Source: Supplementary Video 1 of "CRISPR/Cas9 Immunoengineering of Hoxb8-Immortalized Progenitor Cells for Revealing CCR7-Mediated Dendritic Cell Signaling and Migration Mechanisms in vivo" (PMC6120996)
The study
The authors immortalise bone marrow progenitor cells from Cas9-transgenic mice with doxycycline-regulated Hoxb8, edit their genes with CRISPR/Cas9, differentiate them into dendritic cells (DCs) with GM-CSF, and study how these DCs behave when they reach a lymph node through the lymph.

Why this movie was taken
It compares calcium in DCs with the chemokine receptor CCR7 (left, Hoxb8 Ccr7+/+) and DCs in which Ccr7 was disrupted (right, Hoxb8 Ccr7-/-). The DCs express the calcium sensor GCaMP6S (green, brighter when calcium rises); baseline brightness also varies with expression level and cell position. They were injected into the lymph vessel draining to a mouse popliteal lymph node, which was then explanted and kept in warm, oxygenated medium. The caption places the cells in the subcapsular sinus. Two-photon z-stacks were taken every 15–17 s; the printed clock runs from 0:00:00 to 0:30:00 (h:mm:ss). Scale bar 20 µm.

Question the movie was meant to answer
Does GCaMP6S brightness change over time in individual DCs of each genotype, and in how many cells and for how long?

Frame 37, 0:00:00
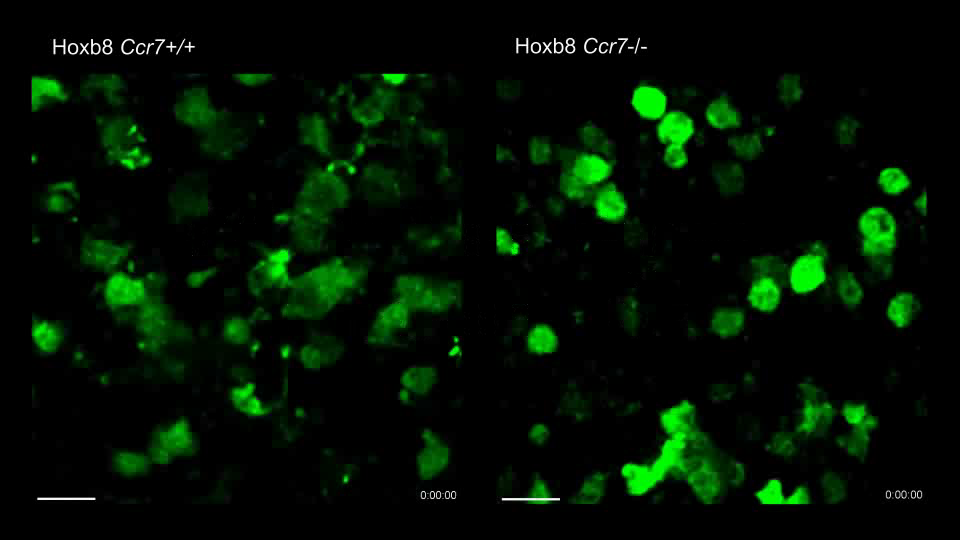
Dendritic cells carried in by lymph have been delivered to the subcapsular sinus, the space beneath the lymph node capsule, and must normally cross its floor to reach the T cell zone. In other work, CCR7 on DCs senses CCL21 and CCL19, and lymphatic endothelium in the sinus ceiling scavenges these ligands through ACKR4; without ACKR4 the inward CCL21 gradient is lost (PMC5602158). CCR7 signals through Gi: in a human DC line, CCL19 or CCL21 evokes a rapid, transient calcium rise that pertussis toxin abolishes (PMC8482423). The likely route is Gβγ activating PLCβ, with IP3 releasing calcium from the ER, which GCaMP6S would report as brightening. The movie asks whether such calcium changes occur in individual DCs here, and whether they need CCR7.

At the start, many Ccr7+/+ DCs are irregular or elongated, some with thin bright processes or fragments beside them, which suggests they are spreading or crawling. Most have moderate or dim signal. Many Ccr7-/- DCs are compact and round, about 10 µm across, though some lie in irregular clusters. Several are very bright, and others show a dimmer centre, probably a nucleus that largely excludes the sensor. The brightest could have high calcium, but strong expression, shallower position or poor health could look the same. One time point cannot separate these; only changes within each cell can.

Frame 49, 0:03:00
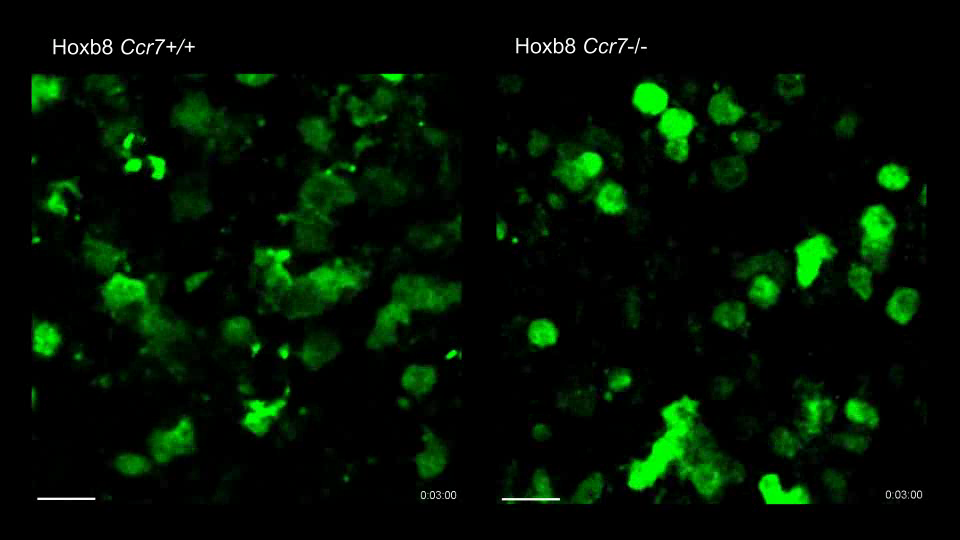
One Ccr7+/+ DC is already firing repeated calcium pulses. This dim cell with curved processes, near the field edge, jumps about fourfold to saturating GCaMP6S signal at 0:45, rises again at 1:30 and 2:00, and more weakly at 3:00. Each rise fills a single stack and is gone in the next, while neighbouring cells do not change, so rapid calcium release and clearance in place fits far better than a shift in depth. A second Ccr7+/+ DC, bearing an arc-like process, flares abruptly at 3:00. CCR7 is one possible trigger, but nothing here identifies it.

Most DCs of both genotypes otherwise hold their position and signal, so there is no population-wide calcium rise. No Ccr7-/- DC pulses. A small bright knockout cell or fragment becomes visible between 2:15 and 2:30 and is fading by 3:00; arrival from another depth or by flow is as plausible as a calcium rise.

Both genotypes remodel. One very bright Ccr7-/- DC goes from rounded to a tapered wedge with its body hardly moving, so CCR7 is not required for a DC to polarise here; actomyosin contractility probably drives this, and display saturation would hide a calcium rise in it. Beside a dim Ccr7+/+ DC, bright fragments gather into thick curved pieces, perhaps one remodelling cell.

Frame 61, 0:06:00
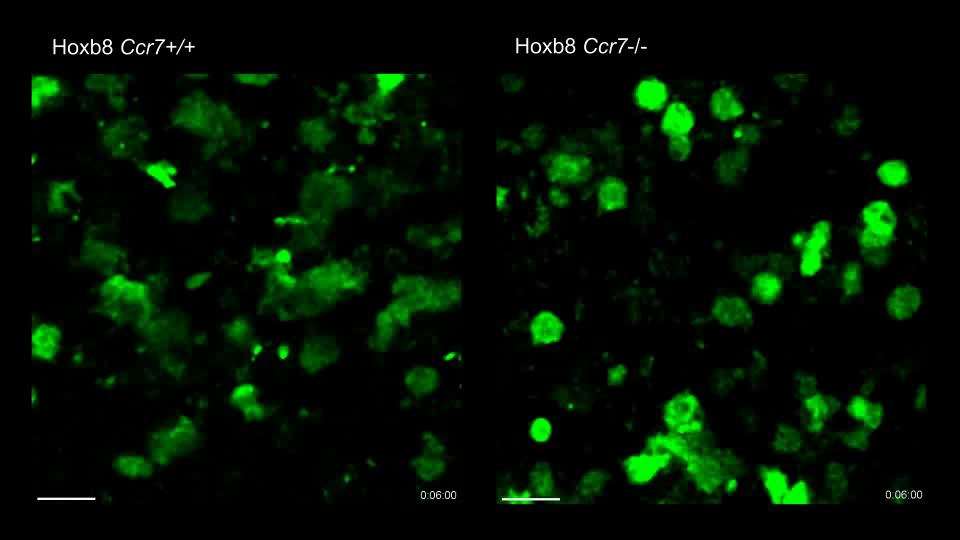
Calcium pulses now appear in at least three Ccr7+/+ DCs. A dim, broad cell jumps more than threefold to saturating GCaMP6S signal at 3:30, is dim by 3:45, flares again at 4:30 and is back at its starting level by 4:45. The DC with curved processes near the field edge, which was already pulsing, fires at 3:30 and 5:15. The DC with the arc-like process, dim again at 3:15 after its 3:00 flare, brightens at 4:15 and 5:00. Most of these fill one stack, so each lasts under 30 seconds, and the cells stay in place, which favours calcium release and clearance over movement in depth. Some rises are slower: a two-lobed DC, or adjoining pair, near the opposite edge brightens from 3:45 to 4:15 and falls by 4:30. The ER probably releases the calcium and pumps clear it; CCR7, extracellular ATP or mechanical input could be the trigger.

Among Ccr7-/- DCs, one small, round, dim cell jumps to saturation at 3:15, within one 15-second step, and stays there through 6:00. So calcium can probably rise abruptly without CCR7, but this rise does not recover, which suggests stress rather than a signalling pulse. No other knockout cell shows a comparable change. The wedge-shaped cell becomes narrower and lobed.

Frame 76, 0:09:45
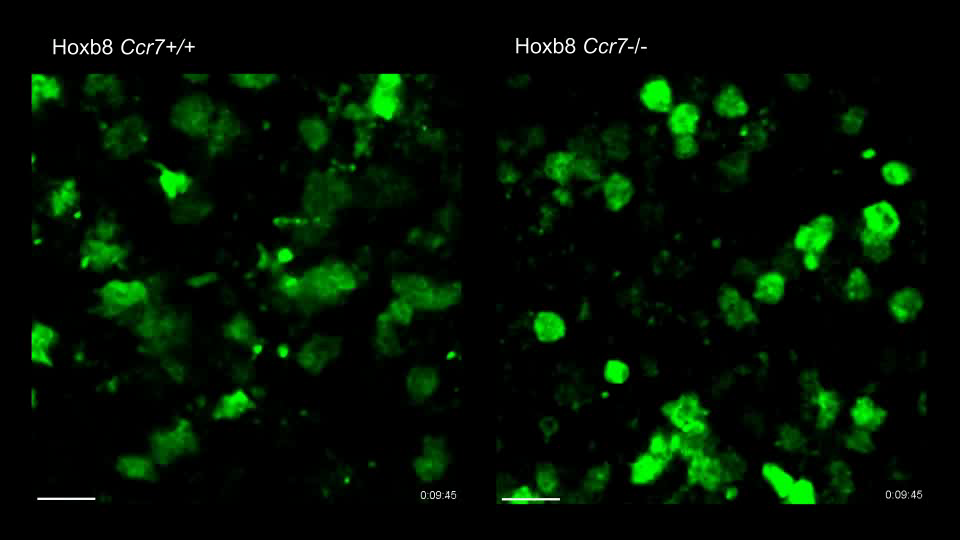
Brief calcium pulses continue in several Ccr7+/+ DCs. An almost invisible DC near the field edge flickers at 6:45, reaches saturation at 7:15 and is faint again by 7:30; its faint outline stays in place, so calcium released and cleared within 30 seconds fits better than a pass through focus. The repeatedly pulsing neighbour with curved processes now shows weaker rises at 6:45, 7:45, 8:15 and 9:45, and the DC with the arc-like process brightens at 7:30. A DC at the opposite border swells into a broad, rounded, saturated body at 7:15–7:30 and then narrows, which may combine calcium entry with movement into the field.

In the knockout, two cells behave differently, holding high signal for minutes. The small round cell bright since 3:15 loses nearly all of it between 8:15 and 8:45, leaving a faint ring in place, so sensor leaking from a damaged cell, or calcium recovery, fits better than departure. A second compact knockout cell brightens steeply between 6:15 and 6:45 and is still saturated at 9:45. This may be sustained calcium loading, perhaps from stress.

A bright Ccr7+/+ DC rounds its body ahead of a thin tail and crawls about 7 µm, probably by actomyosin contraction at its rear.

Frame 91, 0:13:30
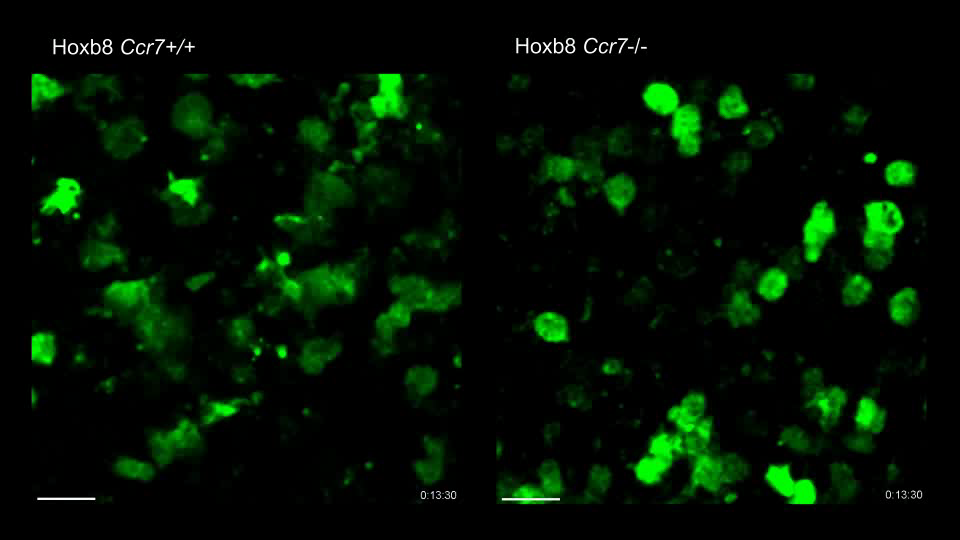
Two Ccr7+/+ DCs near the field edge fire further brief calcium pulses. The small dim DC that saturated at 7:15 does so again at 10:00 and is dim by 10:15. Its neighbour with curved processes shows weak rises at 10:30 and 11:45, stays low from 12:00 to 13:15, then jumps about fourfold to saturation across its body and processes at 13:30. That last rise takes 15 seconds or less and happens in place, which fits ER release or channel-mediated entry better than drift in depth. The irregular gaps between pulses, from half a minute to minutes, suggest intermittent stimulation or a cell near its firing threshold; CCR7 is only one possible trigger.

In the knockout, the isolated compact DC saturated since 6:45 flattens and becomes two-lobed by 11:15, then loses most of its signal by 11:45, leaving a small, dim remnant. The earlier faint ring fades further. High signal for about five minutes followed by collapse has now happened in two knockout cells; it probably reflects calcium overload and death with sensor leakage, rather than receptor signalling, though calcium recovery with rounding or a depth shift remains possible.

The tailed Ccr7+/+ DC pushes a lobe over a dim neighbour and retracts it, while another repeatedly stretches and gathers. The wedge-shaped knockout DC shortens, so remodelling continues in both genotypes.

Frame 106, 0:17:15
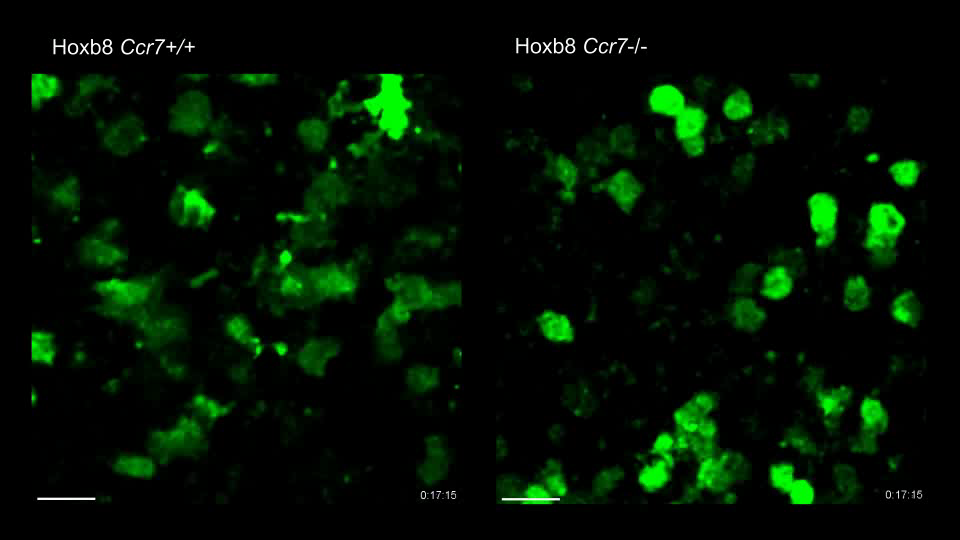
Ccr7+/+ DCs complete one calcium transient and begin another. The DC near the field edge that saturated at 13:30 is dim by 13:45 and stays dim in place, so it cleared its calcium within one 15-second step, probably by SERCA and plasma membrane pumps. Brief pulses and repeated recovery in the same surviving cell argue against overload. At the opposite side, an already bright, branched DC holds a narrow saturated core until 17:00, then at 17:15 its saturated area doubles across a wider body and its processes. A calcium rise fits so abrupt a change best, and its duration is unknown.

No Ccr7-/- DC shows a comparable pulse in this interval; most keep their signal, although calcium rises in the saturated cells would be hidden. The contrast is suggestive, but still rests on few cells.

The tailed Ccr7+/+ DC moves its bright body over its dim neighbour and extends finger-like projections across it, while the stretched DC gathers up and extends toward a dimmer neighbour. The wedge-shaped knockout DC broadens into a block with a short stub and has crept more than 10 µm from where it began, so neither shape remodelling nor slow movement requires CCR7 here.

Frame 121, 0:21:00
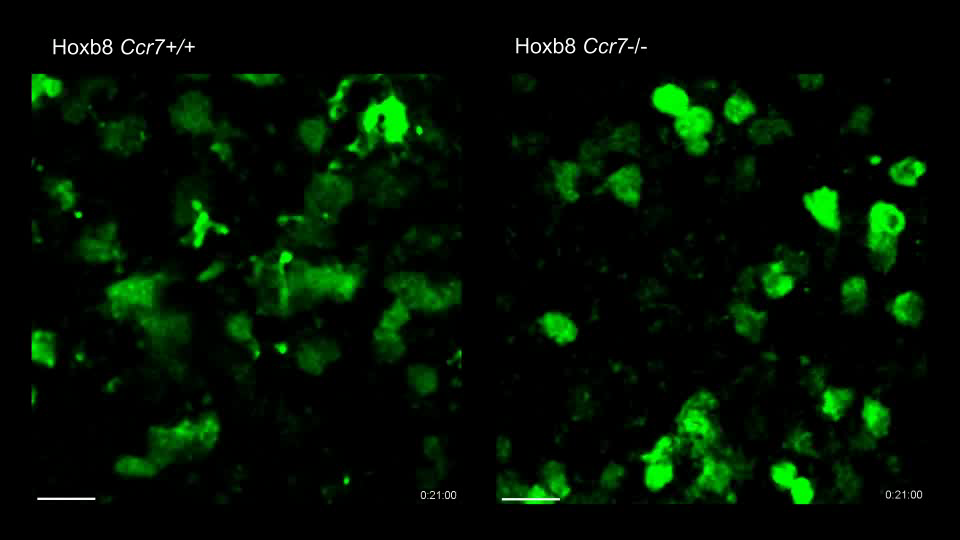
Three Ccr7+/+ DCs now show calcium rises. The branched cell loses its broad saturation by 17:30, so its 17:15 rise was a brief pulse. It then jumps to a threefold larger saturated area at 19:15, holds it through 19:30, shrinks by 20:15 and widens again at 20:30–21:00. The abrupt onset fits renewed ER release or calcium entry, and these later episodes last longer than one stack; the cell also gathers into a horseshoe around a dark centre (a nucleus or a gap between lobes), so reshaping contributes. The stretched DC, now touching a dimmer neighbour, saturates at 17:30 as a ring around a dark nucleus and fades at 17:45; contact could have provoked this, but one event cannot show it. The DC near the field edge pulses again at 18:15 and 20:00, each time for one stack.

The tailed Ccr7+/+ DC becomes a thin, three-armed form as it leaves its dim neighbour, keeping its signal, probably by retracting its broad lobe while extending actin-rich processes. Near the centre, a bright spot becomes joined to a stalk roughly 15 µm long, probably a stretched process.

Ccr7-/- DCs show no clear, brief calcium pulse; one central cell dims modestly at the end. The wedge-shaped cell re-forms an oblique point and keeps creeping without CCR7.

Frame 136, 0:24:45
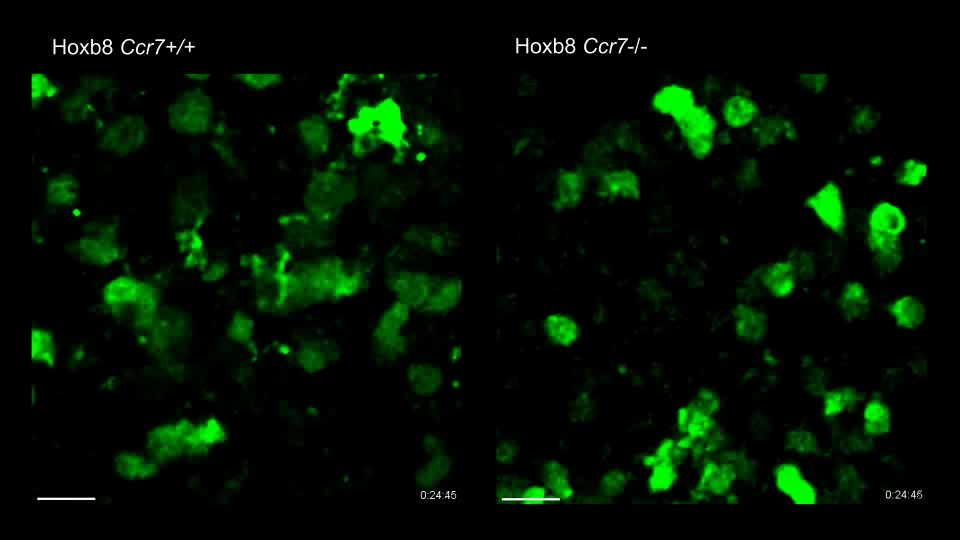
The branched Ccr7+/+ DC keeps producing calcium rises on top of a high baseline, while sub-minute pulses in other cells pause. Its saturated area shrinks to about 21:45, triples by 22:30, falls by 23:15, more than doubles within one 15-second step at 23:30, dips, and is broad again at 24:15–24:45. Expansion this abrupt, with recovery in between, fits recurrent calcium release or entry better than reshaping alone, although its lobes move too and saturation hides the true amplitude. The repeatedly pulsing DC near the field edge stays low throughout. Small round bright bodies beside the branched cell could be shed fragments or carried in.

The DC that had stretched toward a dimmer neighbour is now pressed against it, looking like one end of an elongated cell. It brightens gradually from about 21:15 to 23:15 and stays bright, perhaps from sustained calcium entry or because it has gathered into a more compact body.

The three-armed Ccr7+/+ DC draws in its arms by about 23:00, then frays into thin, dimmer strands, probably through actin remodelling, although damage or a depth shift is possible.

Two bright Ccr7-/- pairs press into continuous outlines, and the wedge-shaped cell sharpens to a triangle. Contact and shape change therefore continue without CCR7, still with no clear brief pulse.

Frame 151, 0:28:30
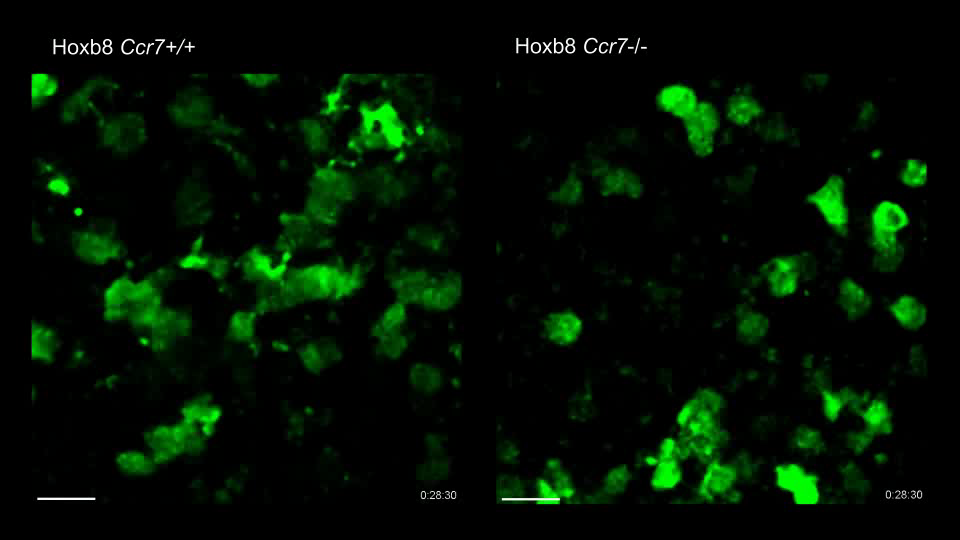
Brief calcium pulses resume in several Ccr7+/+ DCs. The repeatedly pulsing DC near the field edge, quiet for about six minutes, saturates at 26:15, 26:45–27:00 and 28:00; it is dim again by 28:15 and partly bright at 28:30, while its body becomes smaller and more compact. Calcium-driven actomyosin contraction could explain that, but so could stress. The DC pressed against a dimmer neighbour saturates as a rounded body at 27:15 and dims at 27:30. A dark cleft between the two at 28:00 confirms they are separate cells. A two-lobed DC, or adjoining pair, brightens at 27:30–27:45, and a spread DC doubles its signal at 28:15 for one stack. The branched DC stays broad and saturated until 26:00, narrows, and widens again at 27:30–27:45.

Near the centre, frayed Ccr7+/+ strands gather into thicker forked bodies, which favours living, remodelling processes over breakdown.

No Ccr7-/- DC shows a clear brief pulse. The triangular cell stretches and flares at one end. Many knockout cells in one part of the field dim together in a single step at 26:30 and stay dimmer; because neighbours change at once and their shapes persist, a shift in depth or illumination explains this better than falling calcium.

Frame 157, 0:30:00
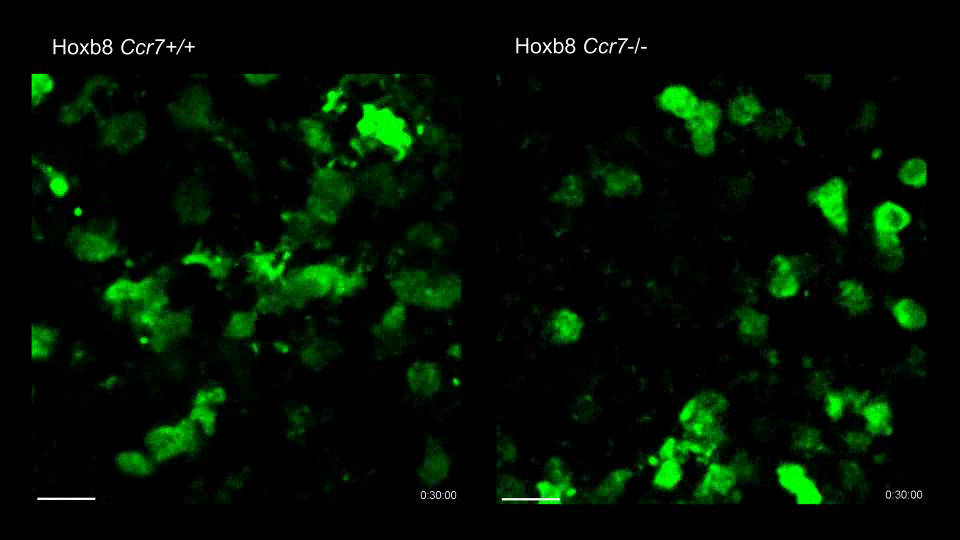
A Ccr7+/+ DC ends the movie with an abrupt calcium rise. The branched cell keeps its lobed form and dark gaps through 29:45, then saturates across a broad, filled body by 30:00. Such a fast change fits another pulse of ER release or calcium entry on top of its high baseline better than gradual reshaping, although recovery is not recorded. The compact DC near the field edge brightens again at 29:00 and partly at 30:00. Between these rises it no longer falls to its earlier dim level, and it rounds up with a thin tail, so its baseline calcium may now be raised, or its cytoplasm more concentrated.

Ccr7-/- DCs keep their signal and show only modest shape change. Over 30 minutes, brief pulses recur in about seven Ccr7+/+ DCs, most often in one cell near the field edge, while the clear knockout changes are two sustained rises that end in loss of signal. This suggests CCR7 supports sporadic calcium signalling, but the events are concentrated in few cells, one field represents each genotype, and saturation and possible differences in cell health prevent proof.

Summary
Dendritic cells delivered by lymph to the subcapsular sinus normally use CCR7 to sense CCL19/CCL21 and cross its floor. CCR7 signals through Gi and can evoke a brief calcium rise (PMC8482423), which GCaMP6S would report. Here, most DCs of both genotypes kept a steady signal for 30 minutes, with no population-wide calcium rise. About seven Ccr7+/+ DCs brightened briefly in place. One near the field edge pulsed repeatedly (0:45, 1:30, 2:00, 3:30, 5:15, 13:30, 18:15, 20:00, 26:15, 26:45, 28:00, 29:00, with weaker rises between). Others fired a few times: a broad cell (3:30, 4:30), a small dim cell (7:15, 10:00) and a stretching cell (3:00, 4:15, 5:00, 7:30, 17:30, 27:15). A branched cell with a high baseline surged repeatedly from 17:15 to 30:00. Two Ccr7-/- DCs instead rose steeply, stayed saturated for about five minutes and then lost their signal (3:15–8:45, 6:30–11:45). Both genotypes remodelled, probably through actomyosin. A tailed Ccr7+/+ DC crawled about 35 µm and a wedge-shaped Ccr7-/- DC about 20 µm, so slow movement did not require CCR7. No DC was clearly seen to cross the sinus floor.

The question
Yes, in a minority of DCs, and differently by genotype. Among Ccr7+/+ DCs, about seven show rises, roughly two dozen clear pulses in all, about half of them in one cell. Most fill a single stack and so last under 30 seconds; a few last up to a minute, and the branched cell's later surges run from under a minute to nearly two minutes. Two Ccr7-/- DCs change clearly, each for about five minutes, with no clear brief pulse. This suggests CCR7 supports sporadic transients, but does not prove it: pulses cluster in few cells, one field is shown per genotype, 15-second sampling can miss pulses, and saturation, depth and cell health confound brightness. Simultaneous dimming of many knockout cells at 26:30 is probably a depth or illumination shift. The movie cannot identify the trigger.

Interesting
1. Ccr7+/+ DCs are often spread or branched, while many Ccr7-/- DCs stay compact and round (0:00–30:00). CCR7 might promote adhesion or spreading on chemokine-bearing surfaces. The difference is clear here, its cause uncertain; depth, health or clonal variation could explain it. Test by co-injecting both genotypes with different labels, re-expressing CCR7, or using plt/plt hosts, which lack most lymphoid CCL19/CCL21.

2. Two Ccr7-/- DCs saturate for about five minutes, then lose their signal in under a minute, leaving a faint ring or remnant (3:15–8:45, 6:30–11:45). This could be calcium overload and death, releasing ATP that might stimulate neighbours. Confidence is moderate for death and low for signalling, as no neighbour visibly responded. Test with a death dye, a calcium-insensitive reference protein and apyrase.

3. One Ccr7+/+ DC pulses a dozen or more times at irregular intervals, pauses from about 20:00 to 26:15, then resumes as it compacts and rounds up with a thin tail. Repeated recovery argues against dying; it may sit near its firing threshold, sampling patchy chemokine or ATP, and later calcium may drive contraction. Confidence is high for the pulses, low for their cause. Test with faster imaging, CCR7 ligand blockade, pertussis toxin, apyrase and ROCK inhibition.

